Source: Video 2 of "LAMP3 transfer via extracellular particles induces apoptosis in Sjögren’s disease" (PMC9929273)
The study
The authors work with A253 cells, a human cell line of salivary ductal origin. They overexpress the lysosomal membrane protein LAMP3 in some cells, collect the extracellular particles found in the culture medium, and test what these particles do to cells that do not overexpress LAMP3 ("naïve" cells).

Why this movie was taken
To watch naïve A253 cells live in the presence of particles collected from cells stably expressing LAMP3 fused to mGFP. The particles (100 µl) were added immediately before imaging began. The naïve cells carry no fluorescent label; they are seen in the grey transmitted-light image. Green should be LAMP3-mGFP, brought in with the added particles. Single panel, widefield microscope, 40×/0.75 NA objective, 37 °C and 5% CO2. The file has 131 frames; the frame interval and total duration are not stated, and there is no clock or scale bar in the frames shown. The caption gives only the video number; the content was matched from the text and the file order.

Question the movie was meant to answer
What becomes of the green particles over time, and does the appearance of the unlabelled cells change or stay the same?

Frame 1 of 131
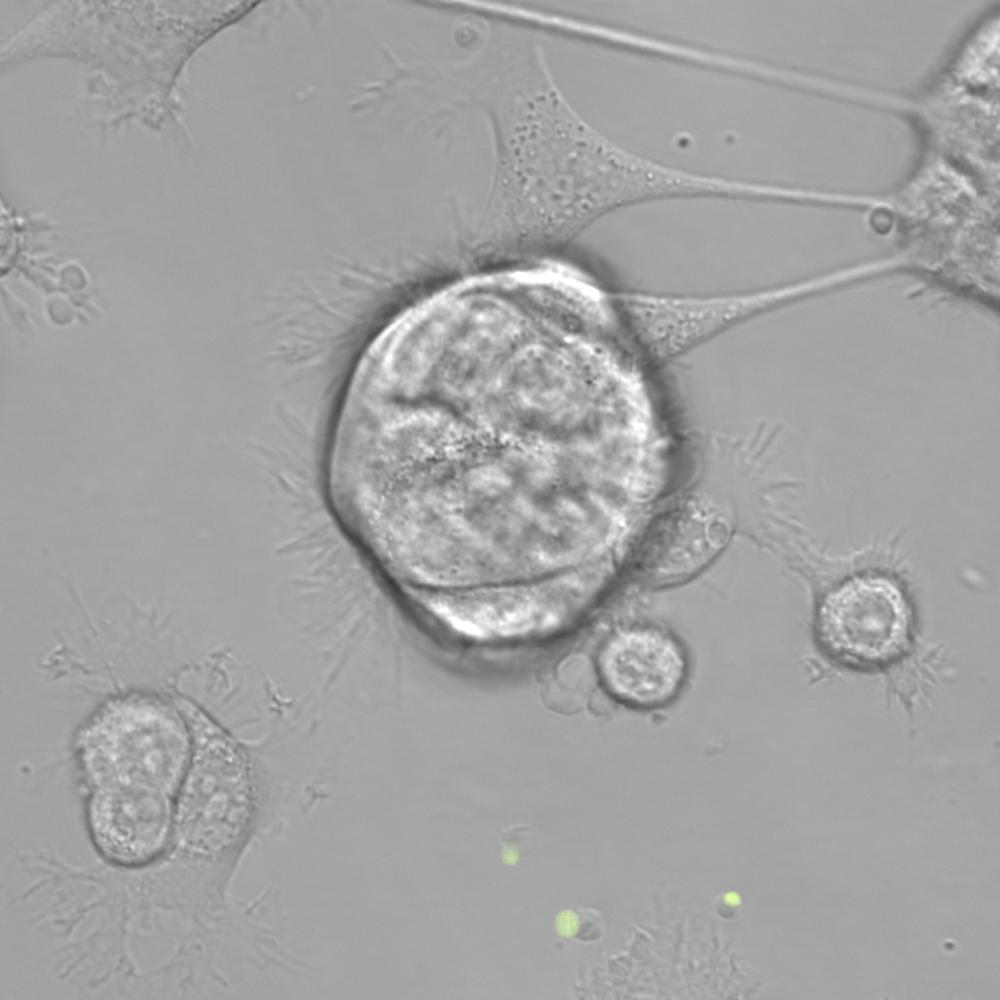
A253 cells, from a salivary ductal line, normally adhere, spread and join into epithelial islands, and they take up outside material by endocytosis or engulfment and pass it to lysosomes. LAMP3 spans the lysosomal membrane, so LAMP3-mGFP on extracellular particles marks membrane released by the donor cells. The experiment asks whether these particles bind to or enter naïve cells, and whether contact alters the recipients.

At this starting point the particles appear to be still outside the cells. Three LAMP3-mGFP bodies lie in open space near a fringe of thin cell processes, and no naïve cell carries signal. Each sits beside a similar-sized unlabelled sphere, probably the same body having drifted between the two exposures. They are a sizeable fraction of a rounded cell's width, far larger than exosomes and closer to large vesicles or apoptotic bodies; smaller particles could be present unseen.

The cells already vary. A compact, multicellular mound dominates, thin granular cells stretch long processes to a neighbouring cluster, and others are rounded. Fine fibres around many could be filopodia or retraction fibres. Clear blebs or vesicles beside some rounded cells suggest stress or poor attachment, and since particles were only just added, these features are probably baseline.

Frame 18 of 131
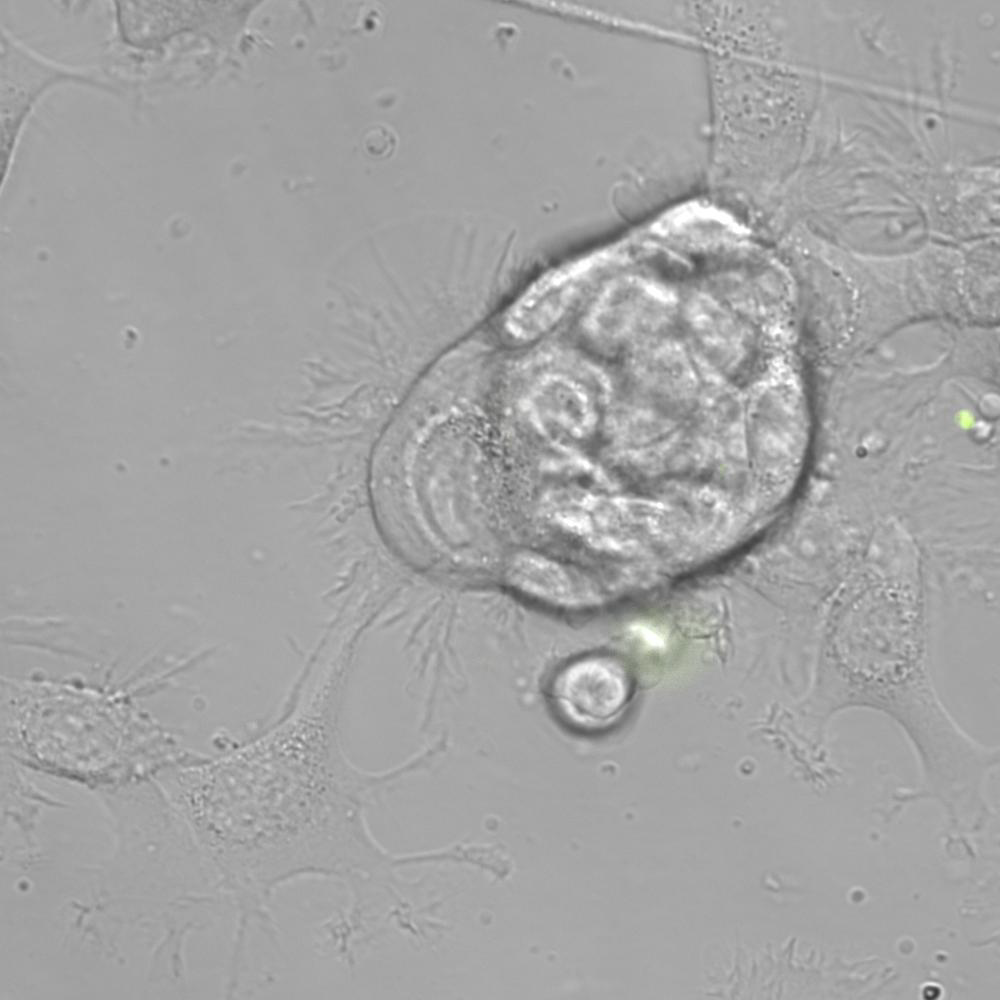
The naïve cells are mainly adhering and rearranging, while LAMP3-mGFP material reaches their borders without clear uptake. The compact mound loosens and shifts toward its neighbours. First its outline becomes angular, then one marginal cell spreads into a broad, thin lobe with a visible nucleus, probably as actin-driven protrusion and new adhesions overcome the tension holding the mound together. The isolated rounded cell flattens, the small group beyond it elongates, and the neighbouring cluster opens into a sheet. These recoveries weaken my stress reading for that rounded cell; the one beneath the mound stays rounded and keeps pushing clear blebs from changing sides.

A large LAMP3-mGFP aggregate arrives, meets the mound's edge, then dims and blurs as it passes over and around the rounded cell beneath. It may have left focus, bleached or broken up. The signal across the mound rises and falls with a haze over bare substrate, so it is mostly out-of-focus light, not transfer. As that haze clears, one small, faint LAMP3-mGFP spot remains over the mound's cells; its depth is unknown. Another particle drifts past the spreading cluster, shifting between frames, so it is at most loosely held. Without an untreated control, the spreading cannot be credited to the particles.

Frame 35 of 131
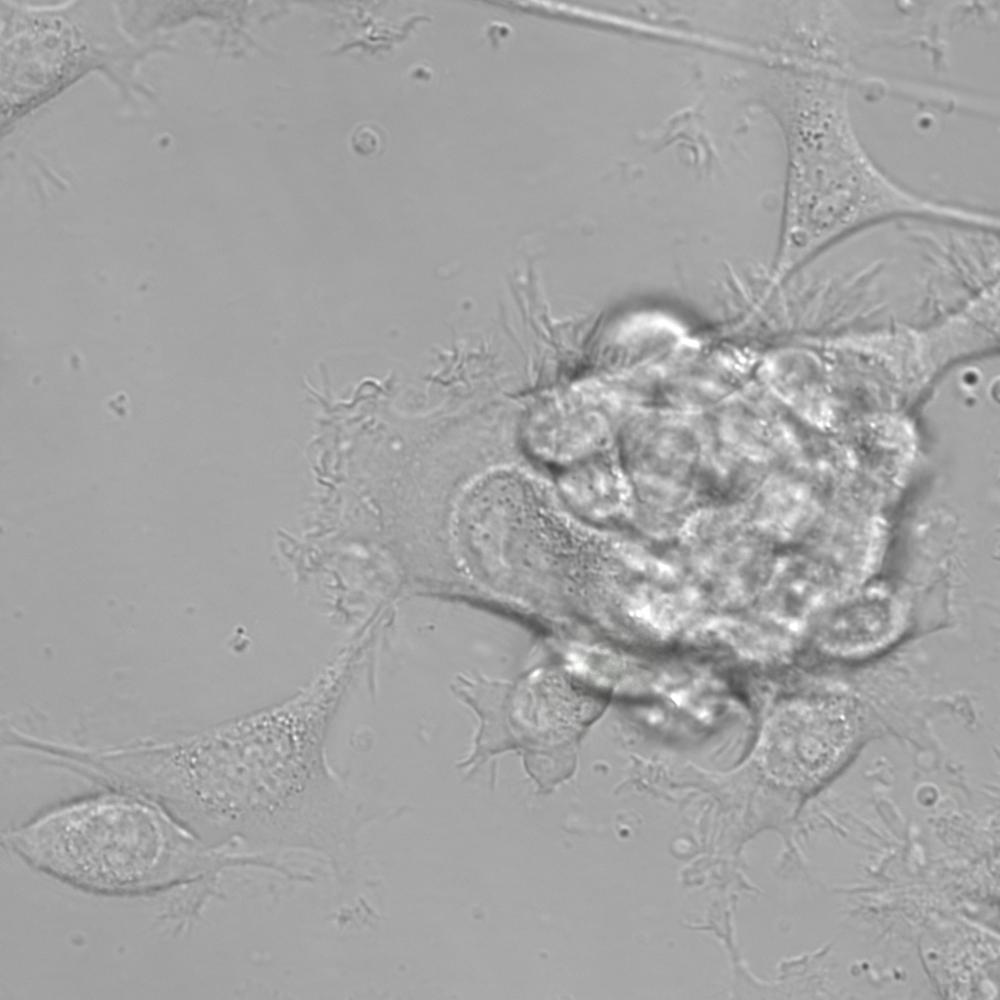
The mound is losing its smooth, taut surface and turning into a looser pile of cells. Individual cells bulge from its margin, while the lobed cell flattens further into a broad lamella around its large nucleus. Probably substrate adhesion and actin-driven spreading are now outcompeting the cortical tension and cell-cell adhesion that kept the group compact. The whole mound also creeps onto the neighbouring cluster, whose cells draw out into tapered processes around a widening gap.

The rounded cell beneath the mound meets its edge, then quickly flattens and sends out short, broad protrusions, so it was viable and my early stress reading fails for it too. A refractile, lumpy bulge later appears beside it; this could be a rounding or blebbing cell, or one squeezed out of the mound.

The LAMP3-mGFP aggregate at this contact site dims, flares once and is then lost from view. The particle over the cluster is gone, which argues against stable binding. The small spot over the mound is different: it keeps its place among the moving cells for several frames before fading. It is probably bound to, or inside, one of them. Widefield imaging cannot tell these apart, so uptake remains unproven.

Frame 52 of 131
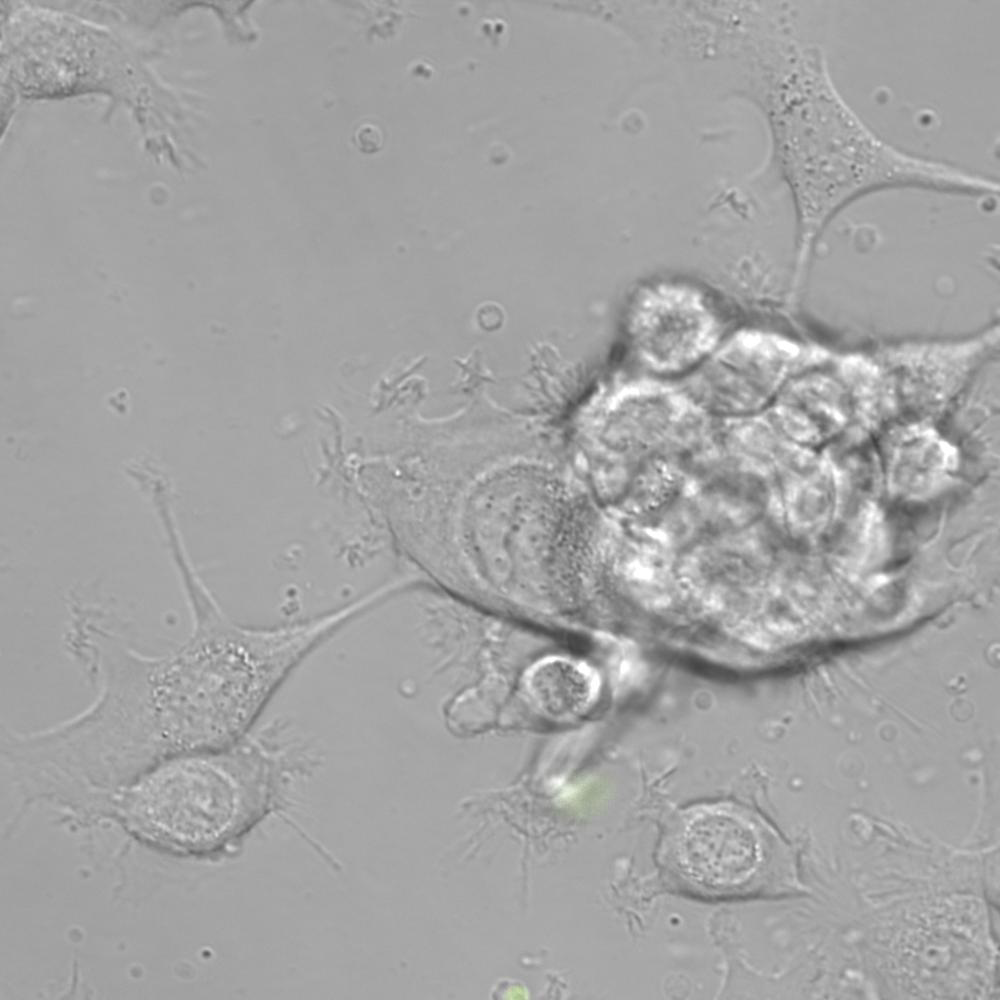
The mound is remodelling rather than steadily dispersing: its cells exchange positions and bulge as distinct bodies, yet its lower margin draws into a smooth, taut arc, so cohesion and contractility still hold it together. Individual cells cycle between spreading and retraction. The cell beneath the lobed cell pulls back into a small refractile sphere with a lobed protrusion, so its earlier flattening was transient. The spread cell at the mound's lower edge lets go, rounds up, then begins flattening again as a separate cell. Further out, a granular cell sends up a new long process while keeping a thin one against the lobed cell.

LAMP3-mGFP returns directly over the flattened cell beneath the lobed cell, so its earlier loss was probably partly defocus. When that cell rounds up, the signal stays outside its edge, beside the refractile bulge, rather than being carried in. It then brightens and fades at the tip of the strand that bulge extends away from the mound, while a second labelled body appears in the open medium beyond. Moving with the strand suggests attachment, though a trapped aggregate is possible, and internalization remains unshown. Similar shape changes in cells without visible signal argue against a response requiring visible particle contact.

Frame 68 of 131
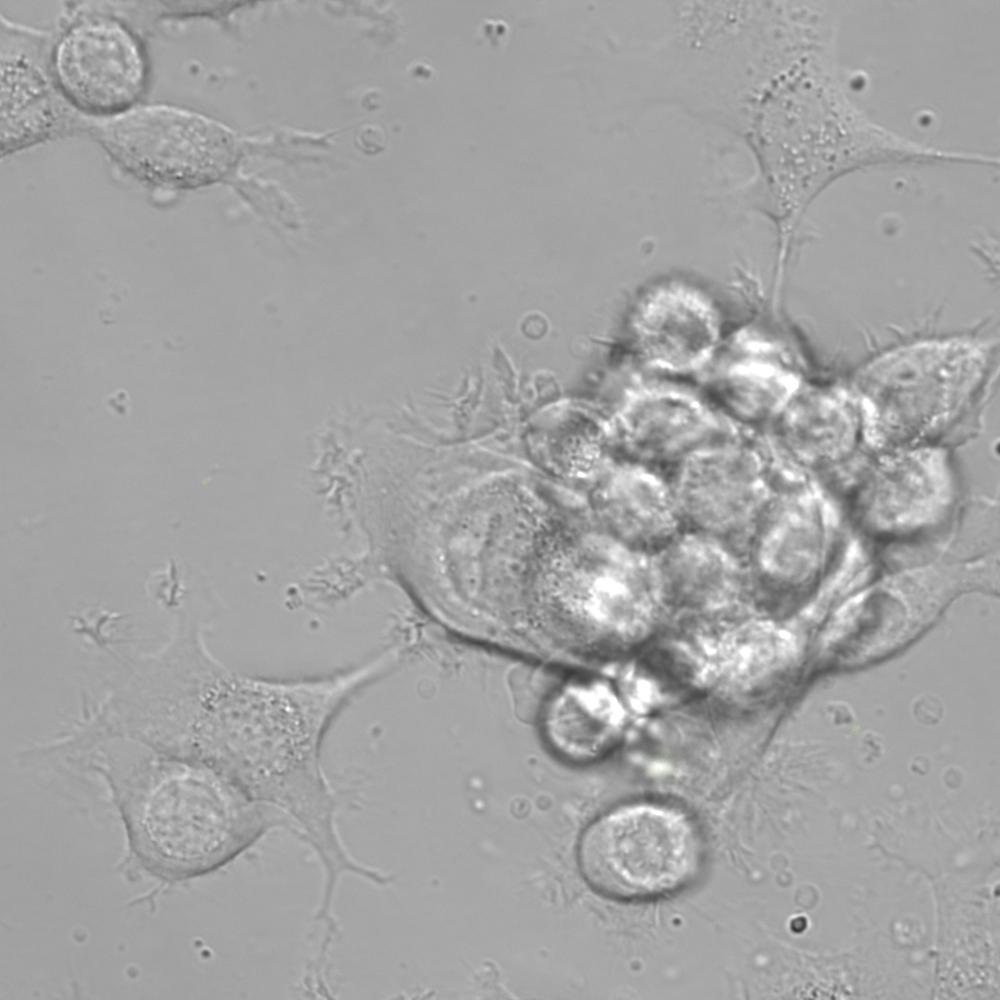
The mound is coming apart into individual cells. Its interior now reads as a cluster of distinct spheres, while cells on the side facing the neighbouring cluster flatten and taper along the substrate, one with a clear nucleus. The taut lower arc breaks up as they do so; it was probably stretched marginal cells wrapping the pile, rather than tension across the whole mound as I suggested. Weakening cell-cell adhesion alongside growing substrate traction would explain this.

Detached cells keep cycling. The separate cell below flattens, then quickly rounds near the end, leaving fine, probably retraction, fibres. One of the far pair rounds and respreads, while its granular partner swaps its upward process for a downward one. Rounding could precede mitosis, but no chromosomes or division are visible.

Two LAMP3-mGFP bodies are involved at the strand. The aggregate stays beside it and dims, while a second, smaller body drifts in through the medium and reaches the strand's tip. Both are lost from view as the strand swings and shortens, and a faint trace reappears beside the shortened bulge. This fits contact with the outside of the strand, though defocus, fading or loss of material remains possible. No cell shows clear internal signal.

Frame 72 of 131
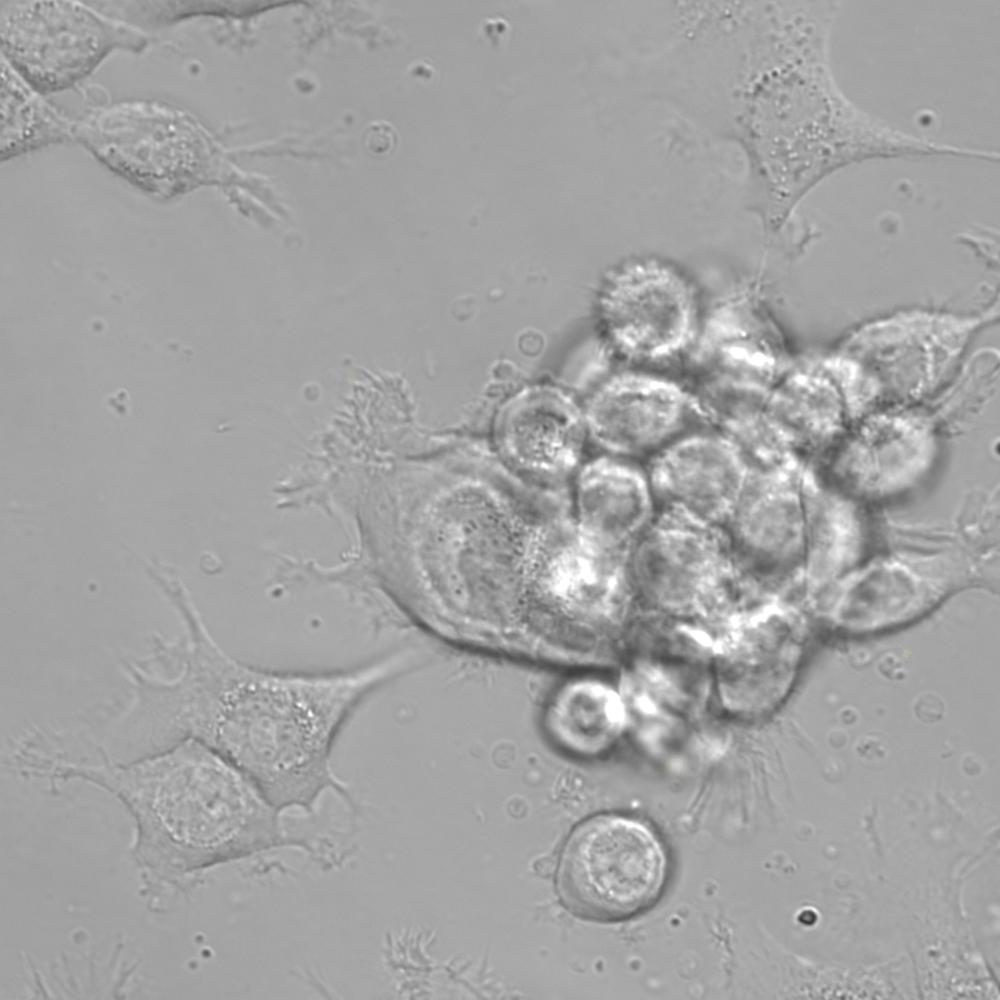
The mound is holding together while its marginal cells cycle between adhesion and release, so "coming apart" was too strong. At its lower edge, a thin, spread cell pulls its lamella in and gathers into a smooth, compact body against the pile, leaving a fan of fine fibres on the substrate. These are probably retraction fibres, left as actomyosin contraction outpaces adhesion. The granular cell above also draws back the process tethering it to the mound, leaving only a thread.

Other cells do the opposite. The rounded member of the far pair flattens into an angular shape as its granular partner withdraws its long lower tail, and a round cell in the distant cluster respreads. The separate cell below stays round without dividing, leaving mitosis unsupported.

LAMP3-mGFP fades and faintly returns beside the bulge, while tiny specks appear briefly in the medium, probably drifting free. No cell gains persistent internal puncta, and cells without visible particles reshape just as much.

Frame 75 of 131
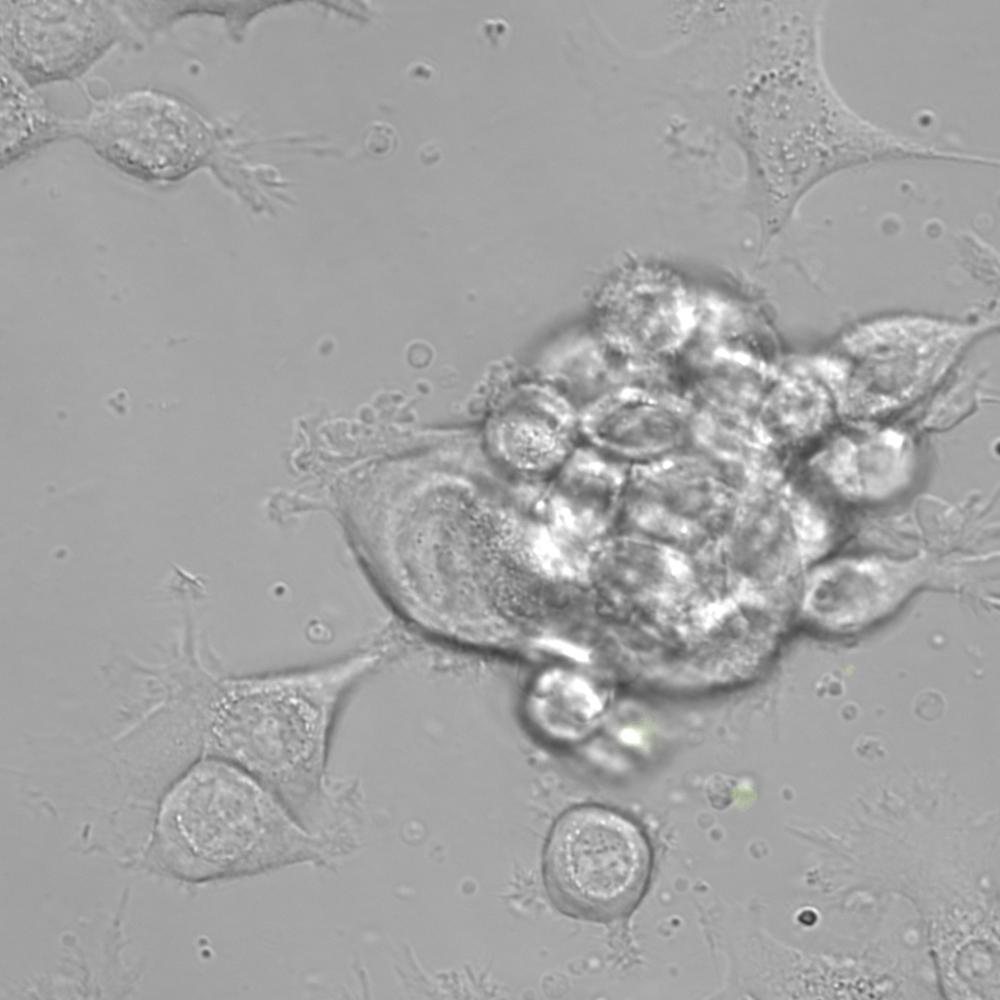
The mound is closing back over its lower edge. The cell that had pulled into a compact body there flattens again almost at once, spreading as a granular layer along the underside of the pile until the margin forms one broad, smooth arc. This supports marginal cells wrapping the cluster, probably through renewed cell-cell adhesion and actin-driven spreading. Meanwhile the lobed cell shifts outward, and its fringe changes from fine fibres to rounded, bleb-like ends.

Outlying cells keep cycling: the granular cell's upward process thins to a thread, its partner draws in its side process and becomes more compact, and the separate round cell turns slightly angular and puts out a short foot without dividing.

LAMP3-mGFP brightens just beyond the shrinking bulge, next to a small vesicle. One labelled body then lies farther out, again beside a vesicle, while separate signal shows on the bulge's refractile remnant. A second body drifting through explains this better than the aggregate splitting, so only the signal on the remnant still bears on attachment to this cell. Uptake is still not shown.

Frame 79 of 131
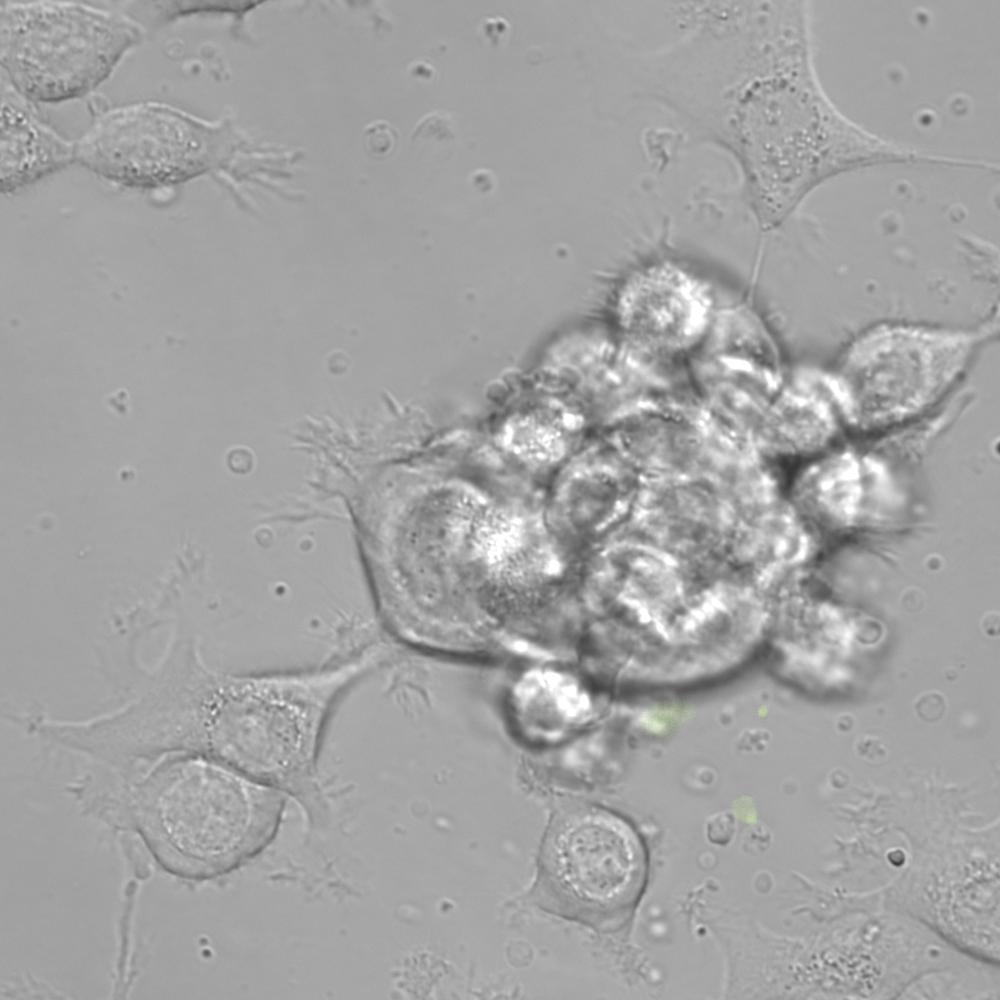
The naïve cells keep switching between adhesion and release, and the clearest release is abrupt. The tapered cell on the mound's side facing the neighbouring cluster holds its stretched shape, then between the last two frames loses its process and recoils into a blurred, lumpy body, probably as its adhesions fail and cortical contraction takes over. The mound's wrapped lower margin stays smooth, so this is one cell letting go. The lobed cell draws inward, its bleb-like fringe becoming fine fibres, while the granular cell above pulls its end to a point on a taut thread reaching the mound.

Others regain footing: the separate round cell becomes angular and spreads without dividing. In the far pair, the granular cell extends a long side process as its partner rounds.

LAMP3-mGFP persists as two bodies, favouring separate aggregates. One stays by the vesicle clump; the other shifts away from the small refractile cell toward the mound's edge and blurs, further weakening firm attachment. No internal puncta appear.

